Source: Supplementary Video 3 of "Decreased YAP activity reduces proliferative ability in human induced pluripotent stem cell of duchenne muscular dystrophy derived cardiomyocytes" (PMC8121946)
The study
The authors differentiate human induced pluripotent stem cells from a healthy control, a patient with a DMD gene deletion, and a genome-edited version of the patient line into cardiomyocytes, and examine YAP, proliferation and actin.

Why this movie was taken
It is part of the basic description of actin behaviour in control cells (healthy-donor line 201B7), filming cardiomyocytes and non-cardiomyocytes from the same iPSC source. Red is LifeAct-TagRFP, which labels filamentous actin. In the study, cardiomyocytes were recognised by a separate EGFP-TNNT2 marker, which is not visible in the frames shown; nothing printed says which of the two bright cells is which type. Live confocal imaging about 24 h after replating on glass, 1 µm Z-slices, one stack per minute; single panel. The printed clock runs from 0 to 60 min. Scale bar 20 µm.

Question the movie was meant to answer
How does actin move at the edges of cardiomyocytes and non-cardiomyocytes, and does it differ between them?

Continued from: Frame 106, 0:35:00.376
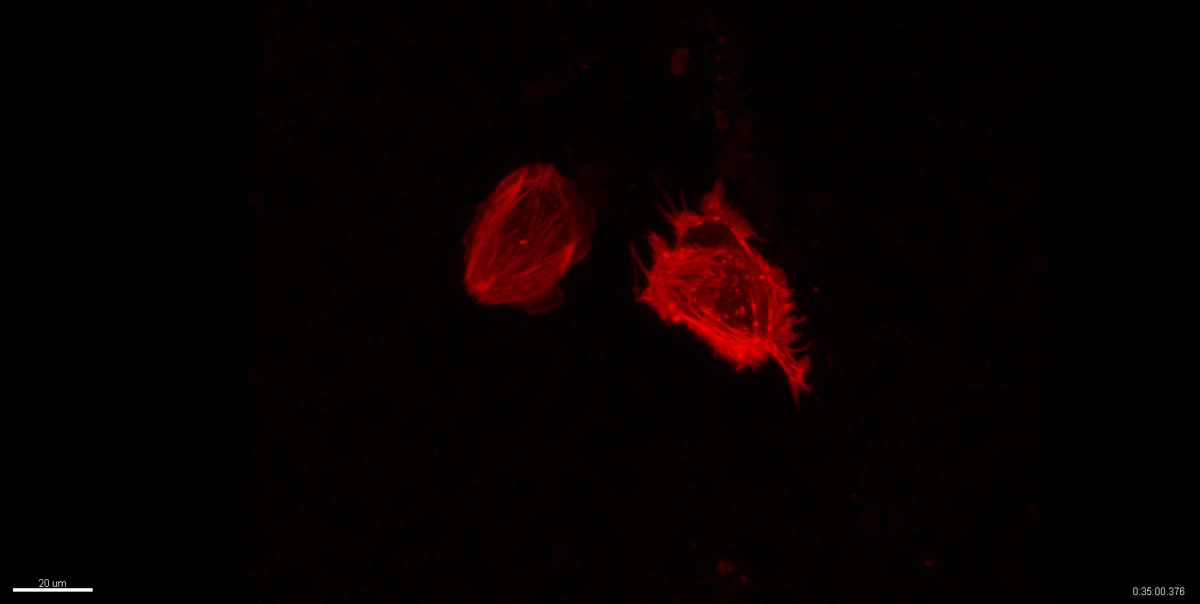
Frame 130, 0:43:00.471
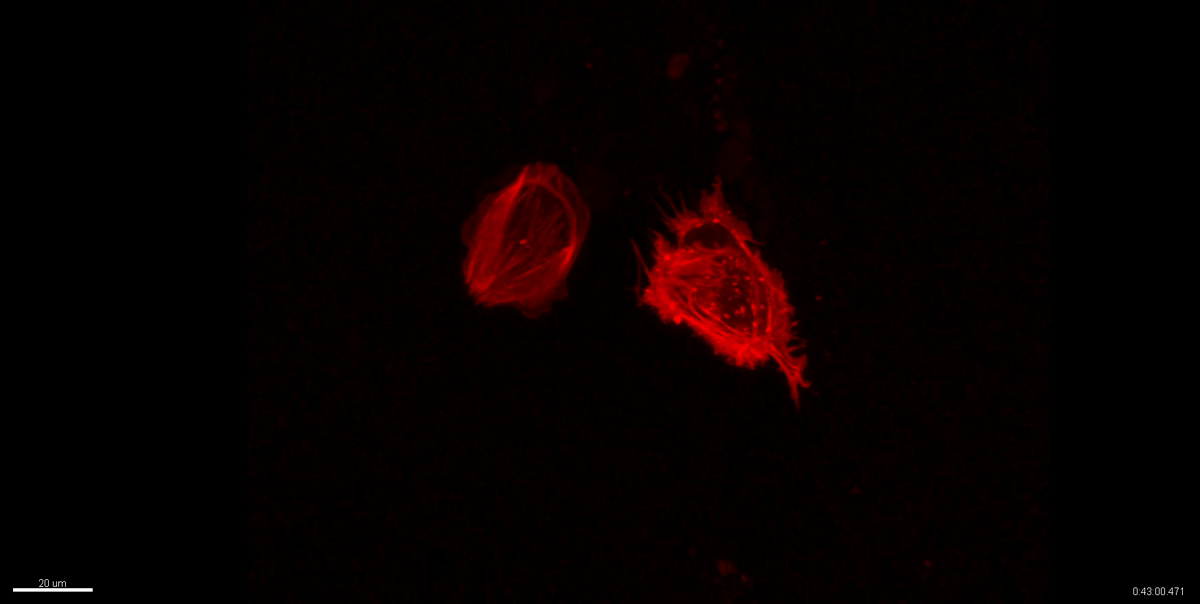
The rounder cell strengthens actin bundles on both of its sides. Along the upper inner flank, a thin curved bundle that was faint at 35 min becomes continuous and bright by 40 to 43 min, standing about twice as bright as its surroundings, while moving less than half a micrometre. In other spreading cells, myosin II gathers lamellipodial filaments into such transverse arcs; here an existing cortical bundle may instead be recruiting or aligning filaments in place. On the opposite side, the long far-side bundle completes its change into a broad band of parallel bundles, about 6 µm wide, with a sharp inner border. These could be stress fibres or early myofibrils, but no striations show.

The fringe outside the inner bundle widens along the whole flank at 38 and 41 min and narrows in between, and the thin actin rim left at 41 min lies further inward at 42 and 43 min. Elsewhere lobes keep cycling: the far flank bulges at 36 and 37 min, the far shoulder at 39 min, a dome caps the top and far shoulder at 40 min and sinks by 41 min, and the far flank swells again by 43 min. A small basal lobe changes shape but remains.

The spiky cell is contracting: its apex slims, and the actin-poor gap beneath shrinks from about 55 to 47 µm². Its tapered process and most spikes hold.

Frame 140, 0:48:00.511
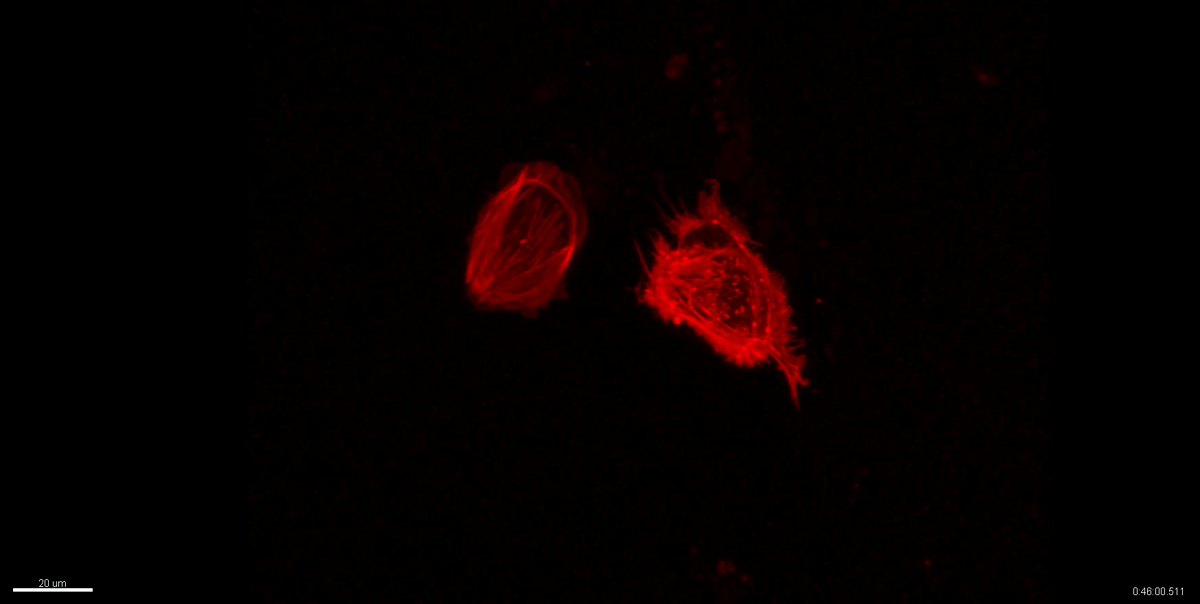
The rounder cell keeps cycling membrane outside an actin scaffold that does not follow it. Over the three minutes to 46 min on the printed clock, the far-flank lobe withdraws by 44 min. A broad, faint lobe swells from the upper inner flank at 45 min and has mostly drawn back by 46 min, when a wider lobe caps the top and far shoulder.

The curved bundle along the inner flank holds its place while the lobe beyond it fills and empties. In other spreading cells, transverse arcs usually flow inward, so this weakens my suggestion that the bundle is a newly gathered arc. It is more likely an anchored cortical bundle, though slow flow could be missed in so short a time. The smooth, actin-poor lobe would suit a bleb, but a thin ruffle remains possible.

At the base, small uneven protrusions persist and change shape, again outlasting the lobes elsewhere. The spiky cell's apical tip bends slightly, while its rim, process and main puncta hold.

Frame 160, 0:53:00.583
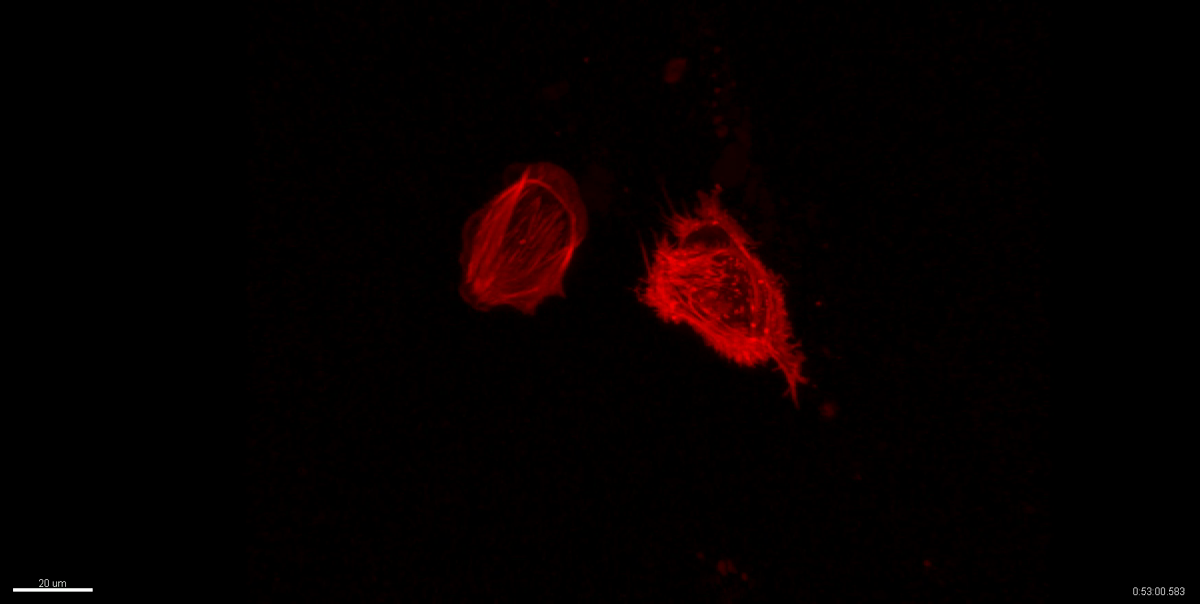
The rounder cell now holds part of its edge out while the rest keeps cycling. The small protrusions at its base sharpen from 47 min, and by 49 min a second point stands at the corner nearest the neighbour with a concave margin between the two; this shape lasts through 53 min. Concave edges between fixed points usually mean that tension is pulling the membrane between adhesions, so the basal protrusions have probably gained a firmer grip here, near the corner that had rounded off by 17 min. Filopodium-like actin or a retraction fibre could also support the points.

Elsewhere the lobes stay brief. The lower inner flank bulges faintly at 47 min, and by 49 min a broad lobe on the upper inner flank appears together with one on the far shoulder. Both have mostly drawn in by 50 min and return, thinner, at 51 min. The far flank swells again toward the base at 52 and 53 min, as the top lobe widens over the inner shoulder.

The inner-flank bundle stays in place, further supporting an anchored bundle over a flowing arc. The spiky cell's bent tip straightens and its process and main spikes hold, but its contraction goes on: the outer rim draws in by about 0.5 µm and the actin-poor gap shrinks by a sixth.

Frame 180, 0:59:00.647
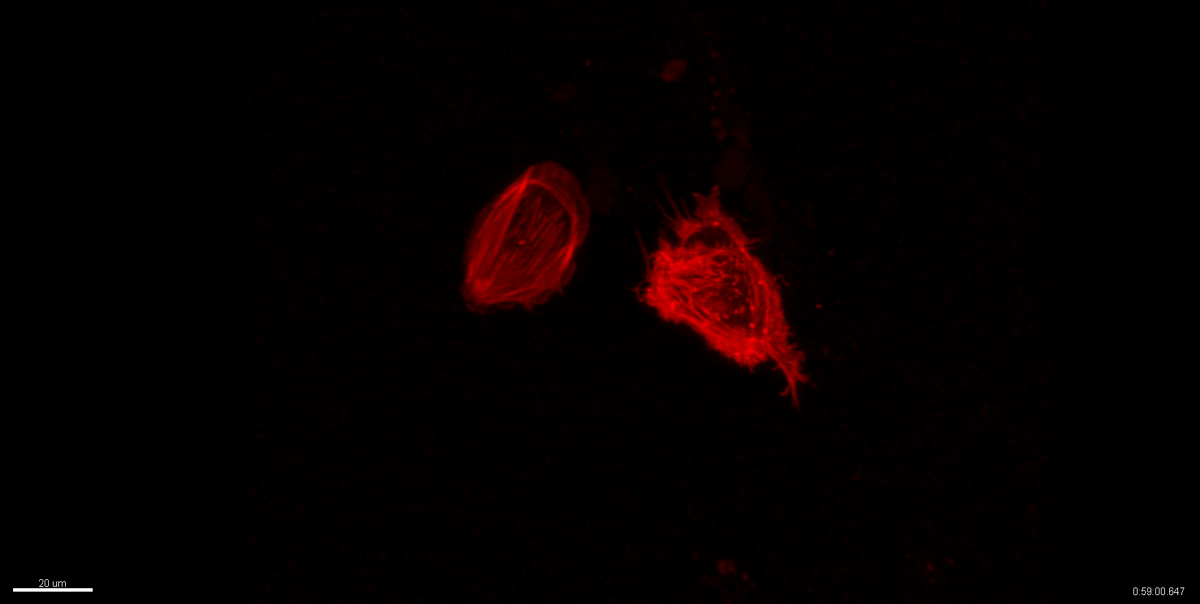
The rounder cell keeps the basal grip it had gained. Two small points, with a concave margin between them, stay within about 1 µm of their places through 59 min, and at 58 and 59 min thin membrane begins to fill the concave gaps beside them. Points that hold for ten minutes or more while the edge between them comes and goes behave like adhesions supporting new protrusion, although stiff actin bundles or retraction fibres could look similar.

Elsewhere lobes still cycle quickly. The lower inner flank bulges at 54 min, a broad lobe spans the top and upper inner flank at 55 min, and by 56 min that flank has drawn in while a nearly circular, thin-rimmed dome stands on the far shoulder. It has mostly sunk by 57 min, as blebs do, though a ruffle is possible. The inner flank swells again at 58 min.

The cell's area is about what it was at the start, near 1,100 µm², so an hour of edge activity reshapes it without net spreading. The spiky cell has by contrast lost about a fifth of its area, with its outer rim drawn in by some 6 µm while long spikes and the process stay. Which cell is the cardiomyocyte remains undetermined.

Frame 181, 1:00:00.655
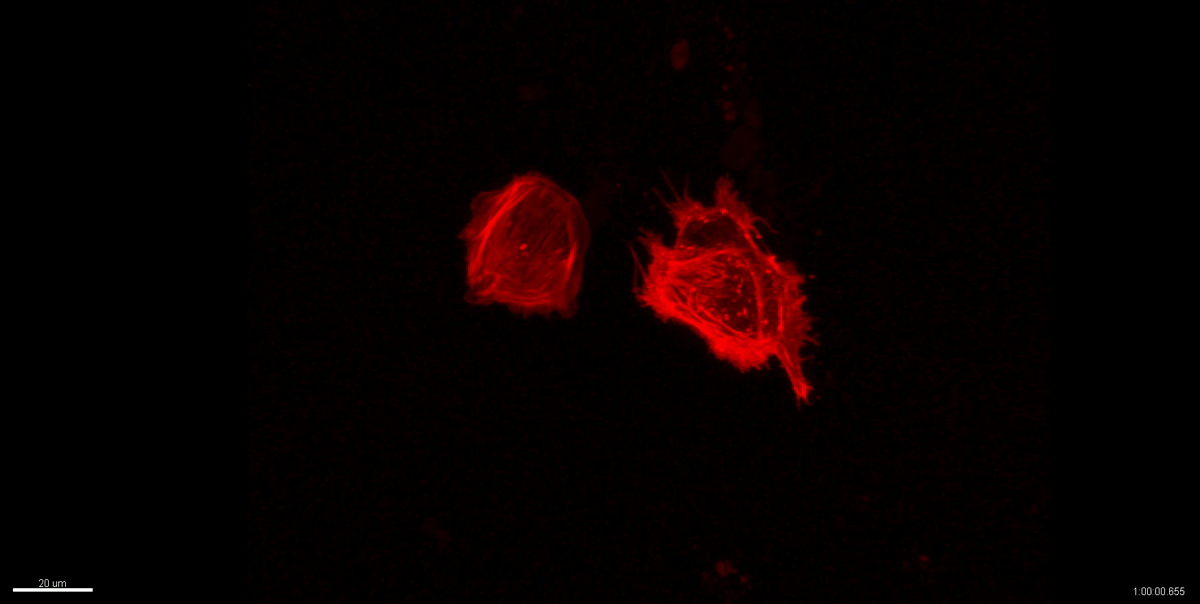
Neither cell's behaviour can be read from this last frame, because it shows the opening image again. Every feature is back where it was at 0 min: the rounder cell's square base with its bundle low down and its pointed inner corner, its single long far-side bundle, the spiky cell's wide outer flank and large actin-poor gap, and even the faint debris. The LifeAct signal has also returned to its starting brightness, after fading by about a quarter during the hour, which living cells being imaged would not do in one minute.

The last real state of the system is therefore that of 59 min. The rounder cell is there still cycling brief lobes around a reorganised scaffold, with its inner corner withdrawn, its far-side bundle widened into a band and its inner-flank bundle strengthened. The spiky cell is slowly contracting, with its spikes and process left extended. Their identities are unresolved.

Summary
Both cells anchor filamentous actin bundles to the glass, while actin assembly, adhesion and probably myosin tension set how the edge moves. Over 59 min the rounder cell raised thin, actin-poor lobes, typically 3 to 5 µm deep, around its perimeter, most of them drawn back within one to a few minutes. Blebs and ruffling lamellipodia both fit. Basal protrusions lasted longer: an angular sheet at 26 min, and points that sharpened from about 47 min and still held at 59 min. Its area stayed near 1,100 µm², but its scaffold was rebuilt. The basal bundle swung inward at about 0.4 µm per minute until 17 min, as the corner nearest the neighbour withdrew, and the long far-side bundle widened into a band after 32 min.

The spiky cell kept its main spikes and tapered process, but its outer rim drew in by about 6 µm, fastest in the first 12 min, its actin-poor gap more than halved and its area fell by about a fifth. It was slowly contracting throughout.

The 60 min frame repeats 0 min and is not cell behaviour.

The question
The movie answers this partly. It shows two distinct edge behaviours in cells from the same iPSC source. One cell extends and withdraws rounded lobes within minutes, and its edge shifts on average about three times as far per minute as the other's (0.75 against 0.25 µm). The other keeps a spike-fringed edge that changes slowly and draws in. It does not show which behaviour belongs to cardiomyocytes, because TNNT2 is not visible and no striations are resolved. A control cardiomyocyte in another movie of this study is spike-fringed and bundle-crossed, more like the spiky cell, but one cell's shape is weak evidence. One cell of each kind cannot establish a general difference.

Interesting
1. The lobe over the rounder cell's top returned about every 3 min through the whole hour, with no consistent direction of travel around the cell. The lower inner flank also fired repeatedly (4, 9, 13, 16, 19, 22, 26, 31, 38, 41, 47 and 54 min), less regularly. A cycle of cortex detachment, rebuilding and retraction could set the interval; blebs elsewhere retract over 1 to 2 min (PMC4632591). I am fairly confident of the recurrence, but one stack a minute could disguise a faster cycle. Imaging every few seconds with membrane and Arp2/3 markers, plus CK-666 or blebbistatin, would separate blebs from ruffles.

2. The rounder cell reorganised its load-bearing actin: an inward-swinging basal bundle, a far-side cable that became a band, and an inner-flank bundle that brightened around 40 min. Short oblique bundles were present in its interior from the start and became longer and clearer. In human iPSC-cardiomyocytes, stress fibres at the edge give rise to sarcomeres (PMC6307863), but non-muscle cells make similar bundles. Alpha-actinin and TNNT2 labelling over several hours would test it.

3. The spiky cell's outer rim drew in while spikes remained along it. This suggests contraction leaving retraction fibres, with moderate confidence. Labelled paxillin and myosin X would distinguish anchored fibres from filopodia, and myosin inhibition should slow the withdrawal.

